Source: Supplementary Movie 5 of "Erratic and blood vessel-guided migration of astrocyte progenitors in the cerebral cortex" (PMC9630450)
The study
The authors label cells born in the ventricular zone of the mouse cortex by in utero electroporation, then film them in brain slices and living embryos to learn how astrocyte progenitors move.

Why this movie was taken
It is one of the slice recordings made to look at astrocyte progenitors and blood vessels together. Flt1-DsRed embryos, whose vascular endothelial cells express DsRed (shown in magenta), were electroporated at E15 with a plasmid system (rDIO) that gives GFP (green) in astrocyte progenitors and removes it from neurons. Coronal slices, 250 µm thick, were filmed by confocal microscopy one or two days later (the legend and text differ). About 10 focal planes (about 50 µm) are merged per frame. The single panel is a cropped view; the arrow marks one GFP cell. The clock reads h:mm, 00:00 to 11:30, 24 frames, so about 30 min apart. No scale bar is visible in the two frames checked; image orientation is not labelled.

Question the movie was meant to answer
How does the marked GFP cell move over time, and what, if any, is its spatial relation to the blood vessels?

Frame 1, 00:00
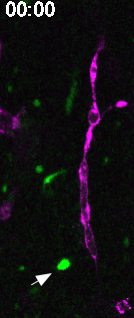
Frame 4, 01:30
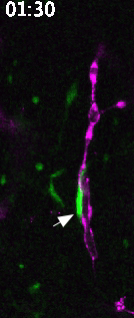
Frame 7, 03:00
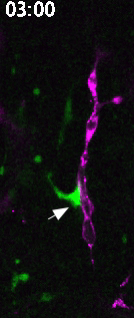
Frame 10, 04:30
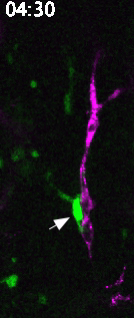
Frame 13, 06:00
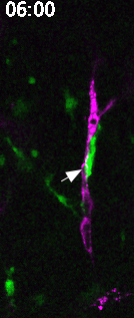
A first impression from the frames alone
A mobile, shape-changing body carries DsRed granules beside the retracting vessel. Seen: the cluster starts as a small ring of puncta off to the side. It then spreads, branches, re-gathers, moves sideways until it lies in line with the tapering vessel, and shifts nearer its original tip by the end. Similar puncta appear, move and vanish near the neighbour in frames 2-9. The DsRed is granular, unlike the smooth endothelial signal. Established: microglia are motile in embryonic cortex and phagocytose debris. Inference: this may be a microglial cell or macrophage carrying ingested endothelial DsRed, so a third, unlabelled cell type could act on both vessel and progenitors. A fragment of dying endothelium or an out-of-depth tip cell are alternatives. The notes do not mention it.

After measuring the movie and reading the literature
Red vessel-coloured granules roam beside a blood vessel
Beside one blood vessel in a mouse brain slice, a cluster of red vessel-coloured granules changes shape and shifts position for over 11 hours, possibly because an unlabelled scavenger cell has swallowed debris from a dying vessel cell, although no swallowing was seen and no such cell was labelled.

What is missing comes first: nothing in these movies labels a scavenger cell or a dying cell, and no swallowing was seen, in this movie or in any of the five others opened. The identity of the object below is inferred.

What is seen is one red object in one movie. Endothelial cells are red here and astrocyte progenitors green. Just beyond the vessel's tapering lower end lies a knot of red granules, present in 24 of 24 frames. It is usually grainier than the vessel and has little green signal. Its outline opens from a radius of about 5 pixels to 13, closes to 4 and opens again, while its total brightness stays fairly steady and falls somewhat late. It shifts sideways into line with the vessel end. Smaller red dots near a neighbouring green cell appear in frames 2-9 only, though a control region also held two dots in frame 1.

The slice deforms. Distant green dots rise 33 to 64 pixels, and the one dot near the cluster moves 12 pixels left and about 10 up. By frame 21 the cluster had moved 25 left and 23 up, so about half of that may be passive. The reshaping is not.

Movie 7 contains one event showing how such granules can arise: a smooth red cell rounds into a ball, turns granular at about 4 hours and scatters. It looks like endothelial death. But its pieces disperse instead of travelling together, green material lies among them, and the red signal later partly rebounds, so it shows a source of granules and not their carriage. Granular red bodies occur in 3 of 5 movies opened, none was noticed in sampled frames of Movie 6, and the in vivo movie was too coarse.

The leading reading, about 50%, is an unlabelled phagocyte carrying endothelial debris. A living endothelial tip at another depth is a serious rival: Fig. 3d's overview shows more red structure in this corner, and in frames 13-14 the vessel's filament comes near the granules, although the gap is dark in frames 1-4. Loose fragments are the other rival. That the object acts on the vessel or progenitors is unsupported.

Fig. 3d prints the granules without comment; searches of the supplement and peer review found nothing. In zebrafish brain, microglia are already known to engulf dying endothelial cells. What remains new is at most a possible mouse-slice example. IBA1, ERG and cleaved caspase-3 staining, or a Cx3cr1 reporter, would decide.

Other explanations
1. Living endothelial tip cell or vessel partly out of depth (about 22%). For: the Fig. 3d overview, apparently a deeper projection, shows DsRed beyond the tip and a larger mass running to the right edge; the tip filament nears the granules in frames 13-14; filopodia could branch. Against: no bridge in frames 1-4, granular texture, sideways roaming.
2. Endothelial fragments or apoptotic bodies without a phagocyte (about 20%). For: Movie 7 fragmentation and dispersal. Against: repeated re-gathering for 11.5 h.
3. Macrophage/microglia expressing Flt1-DsRed itself (about 5%). For: VEGFR1 is implicated in microglial chemotaxis. Against: cytosolic DsRed should fill the cell.
4. Drift, autofluorescence or compression alone (about 3%). For: drift is real. Against: reshaping; no near-duplicate frames.

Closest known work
Nearest: PMC6031709 (passages read): larval zebrafish brain; in 8 of 55 pruning events endothelial cells die, fragment and microglia migrate to and engulf them; microglia are dispensable for pruning. Same: endothelial fragmentation and, if our reading holds, phagocyte clearance. Differs: labelled microglia and seen engulfment, in vivo, fish. Left as new: only a possible mouse embryonic cortex slice example with long-lasting granules, carrier unidentified.
PMC8732885 (passages read): review of embryonic microglial motility and phagocytosis; no endothelial cargo in passages read.
PMC6325556 (passages read): CX3CR1-GFP microglia in electroporated cortical slices; plasmid DNA alters their distribution. No endothelial debris in passages read.
PMC4401640, PMC3795766, PMC6028026: listed by search only, not opened.

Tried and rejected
Rigid drift correction from the vessel gave near-zero shifts, but green dots moved 11-65 px, so it was rejected for local dots. Reading all displacement as self-propelled: rejected, about half may be drift. Last 17 px step not used as a speed (body splits). Bridge to the tip: absent in frames 1-4 but not measured later, and Fig. 3d leaves a depth link open. Tip positions in frames 18-24 unreliable. Movie 8 unusable as a no-slicing control. My first draft ranked a phagocyte at 65% and called most sideways motion non-drift; both were too strong. First registration script failed and was redone.

